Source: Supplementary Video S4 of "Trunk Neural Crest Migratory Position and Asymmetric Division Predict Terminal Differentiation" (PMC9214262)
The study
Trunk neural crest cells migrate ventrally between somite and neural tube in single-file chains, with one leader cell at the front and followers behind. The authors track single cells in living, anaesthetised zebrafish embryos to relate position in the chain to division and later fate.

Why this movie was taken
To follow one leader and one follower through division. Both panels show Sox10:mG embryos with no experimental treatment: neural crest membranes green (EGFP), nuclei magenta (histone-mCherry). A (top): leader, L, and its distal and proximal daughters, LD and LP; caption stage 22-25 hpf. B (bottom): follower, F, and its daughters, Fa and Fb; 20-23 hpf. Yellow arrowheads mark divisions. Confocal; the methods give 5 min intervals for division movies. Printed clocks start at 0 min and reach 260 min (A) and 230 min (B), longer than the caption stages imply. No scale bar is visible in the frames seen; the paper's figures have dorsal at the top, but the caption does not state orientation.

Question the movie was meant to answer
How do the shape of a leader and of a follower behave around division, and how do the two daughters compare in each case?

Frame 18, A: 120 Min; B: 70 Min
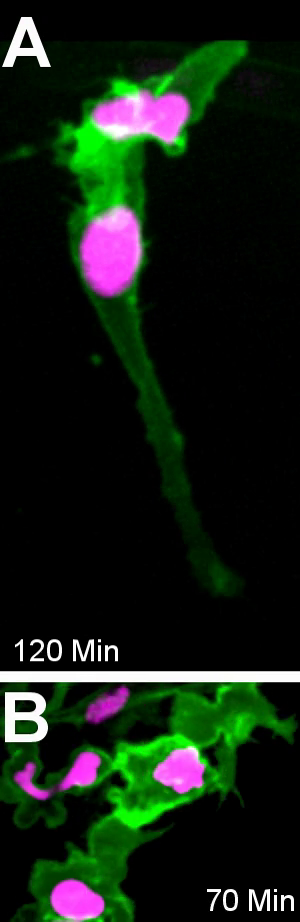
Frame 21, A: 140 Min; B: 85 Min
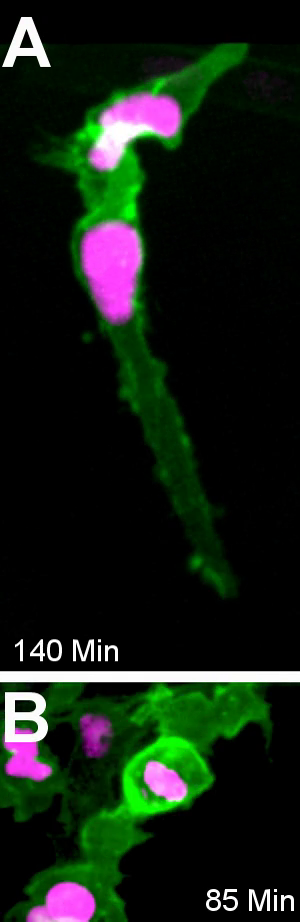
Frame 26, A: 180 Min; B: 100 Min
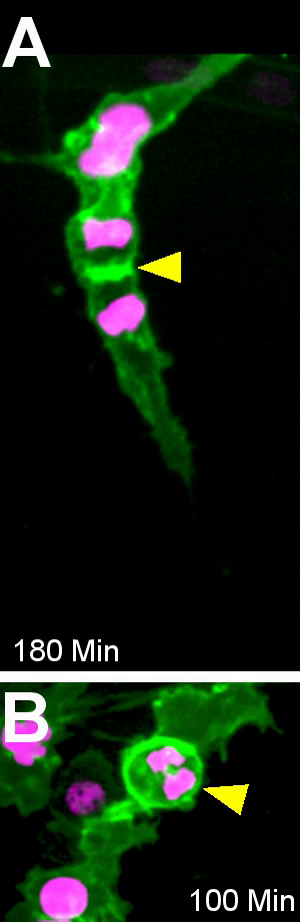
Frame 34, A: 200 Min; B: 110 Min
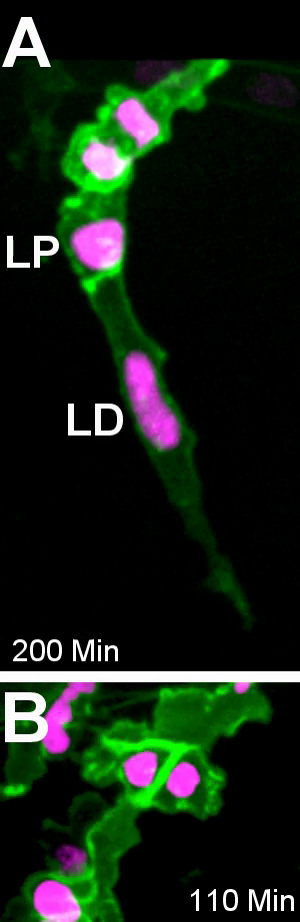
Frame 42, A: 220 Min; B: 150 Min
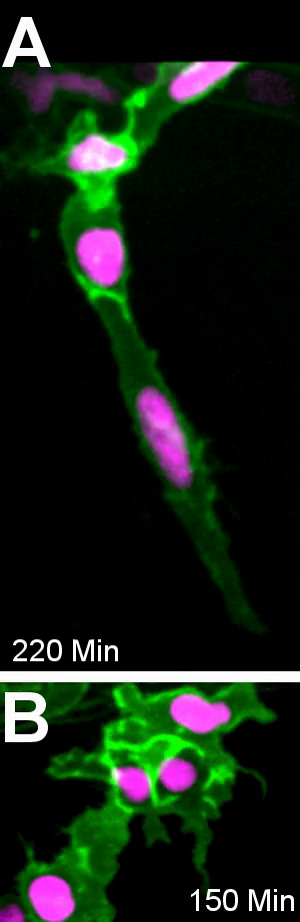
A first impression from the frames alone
A moving, weakly labelled cell may be engulfed by a crest cell in the chain. Seen: a dim nucleus with mottled, pitted chromatin moves ventrally past F, then a small dim nucleus lies in a round, membrane-lined hollow while the adjoining crest nucleus bends into a crescent around it. The nuclear signal fades and the hollow is gone by 130 min. Known: migratory neural crest cells can phagocytose dead cells in zebrafish. The unusual part is that the candidate target appears to travel along the crest path first, so either a dying cell is carried or a live cell is taken in. Since mCherry tolerates acid fairly well, loss of its signal would need degradation, bleaching or departure from focus, not acidification alone.

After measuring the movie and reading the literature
A fast dim cell dents a crest cell
In one event, a faintly labelled, fast-moving cell slips down beside a neural crest chain and lies within a cell-sized round hollow of one crest cell for 10-15 minutes; a nucleus with similar faint labelling then appears on the far side, so the cell was probably passing by and not being eaten.

The tests that would settle this (the z-stack for enclosure, a death reporter, a cell-type marker) cannot be run on this file. What follows is one event in one embryo.

Most of what the first reader saw is in the pixels; the ending was missed, and it changes the meaning. A dim, mottled nucleus sits at the upper left of panel B from the start. Around 75-80 min it begins to run ventrally, and at 90 min it lies inside a broad, thin, faintly green cell. From 85 to 115 min it covers about 50 um, roughly 100 um/h (scale from Fig. 4C). The paper gives 14-18 um/h for leader daughters, so it does not behave like a member of the chain.

At 110 min a small rimmed hollow opens in the next ventral crest cell while the dim nucleus is still outside. In all three frames from 115 to 125 min the nucleus lies within one round hollow about 13 um across, and the crest nucleus bends, its solidity falling from 0.977 to 0.897. At 130 min the hollow is gone and the nucleus is round again. The timing suggests real mechanical contact, which is inference: crest nuclei in Video 3 also bend with no visible occupant.

Was the cell eaten? Probably not. The dim signal drops between 115 and 120 min, stays level to 125 min, then is absent with almost no residue. Digesting so large a body in five minutes is implausible. From 135 min a dim nucleus slides out on the ventral-left side. In its clearest frames its red (148-151) and GFP (19-32) resemble the dim cell, unlike the bright neighbour seen in that corner at 85-95 min (red 208-229, GFP 75-97). A scan found no second nucleus of this kind between 75 and 110 min (8 of 8 time points). At 130 min it could lie hidden beneath the clipped crest nucleus.

Evidence against this match: the emerging nucleus is always cut by the frame edge, its GFP is high at 135-140 min while overlapped, its red drops at 155-160 min, and another dim nucleus appears elsewhere at 195-200 min.

The best account is a living cell squeezing past or into a dent of the crest cell. Brief full enclosure with release is not excluded. The other three movies could not fairly show such an event. The paper does not mention it, and Fig. 4C skips it. Crest phagocytosis of dead cells is published (Zhu et al. 2019, not openable), but this event is not good evidence for it.

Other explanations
1. Live cell fully enclosed for 10-15 min and released (emperipolesis-like). For: closed rim in 3 of 3 frames, cup at 110 min before entry, crescent host nucleus. Against: one flattened view cannot separate it from a deep dent; it also needs the uncertain exit match. About 18%.
2. Phagocytosis and digestion of a dying cell. For: round shape, dimmer nucleus inside, nothing left at 130 min. Against: a ~13 um body would vanish between two frames with almost no red residue (13 pixels above 40); normal crawling until contact; a similar nucleus emerges. About 9%.
3. The dim cell left the imaged depth or was cropped out and the later nucleus is another cell. For: edge-cut identity, partial dimming, another dim nucleus at 195-200 min. Against: timing, speed and brightness match. About 10%.
4. Overlapping outlines with no contact. For: rimmed, empty rounded outlines occur in panel B at 0-25 and 60 min, and nuclei bend unoccupied in Video 3. Against: hollow and bend begin and end with the dim cell. About 3%.
Gradual bleaching or quenching is disfavoured: crest nuclei keep their brightness and the loss is abrupt.

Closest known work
Nearest opened: PMC9129880 (same laboratory and Sox10:mG line; passages). Same: chains of trunk crest imaged live. Differs: no engulfment or macrophage passage found. PMC8060502 (peripheral glial phagocytosis; passages): crest-derived glia clear debris, but later and after injury. PMC11524473 (microglial debris; passages): cites crest as phagocytic and found no microglial debris in sox10 cells.
Nearest by topic, NOT opened: PMC6754278 (Zhu et al. 2019, Cell, migratory neural crest phagocytose dead cells; not in the open collection). Same: zebrafish migratory crest and uptake. Differs: dead targets; here a crawling cell enters and a similar nucleus comes out.
PMC5505699 (mitotic entosis; abstract; opened, but the search words found only references): human epithelial culture. PMC9816111 (abstract only): enclosed nuclei in mutant mouse cortex.
Left as new: only a single unmarked example of a fast dim cell transiently lodged within a trunk crest cell's outline. Ten searches found no print example, but they match titles and abstracts only.

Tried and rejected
Steady fading as proof of digestion: level at 120-125 min, then abrupt loss. Exit nucleus being the earlier ventral neighbour: disfavoured by red and GFP, and that neighbour was at the same frame edge yet bright, so the edge does not explain dimness. Exit nucleus being a second dim cell present all along: none detected before 140 min by the scan, though it could have been outside the frame. Nuclear bending as proof of a phagosome: non-specific. Freezes as cause: they precede the hollow. Drift: neighbouring crest nuclei do not share the motion.

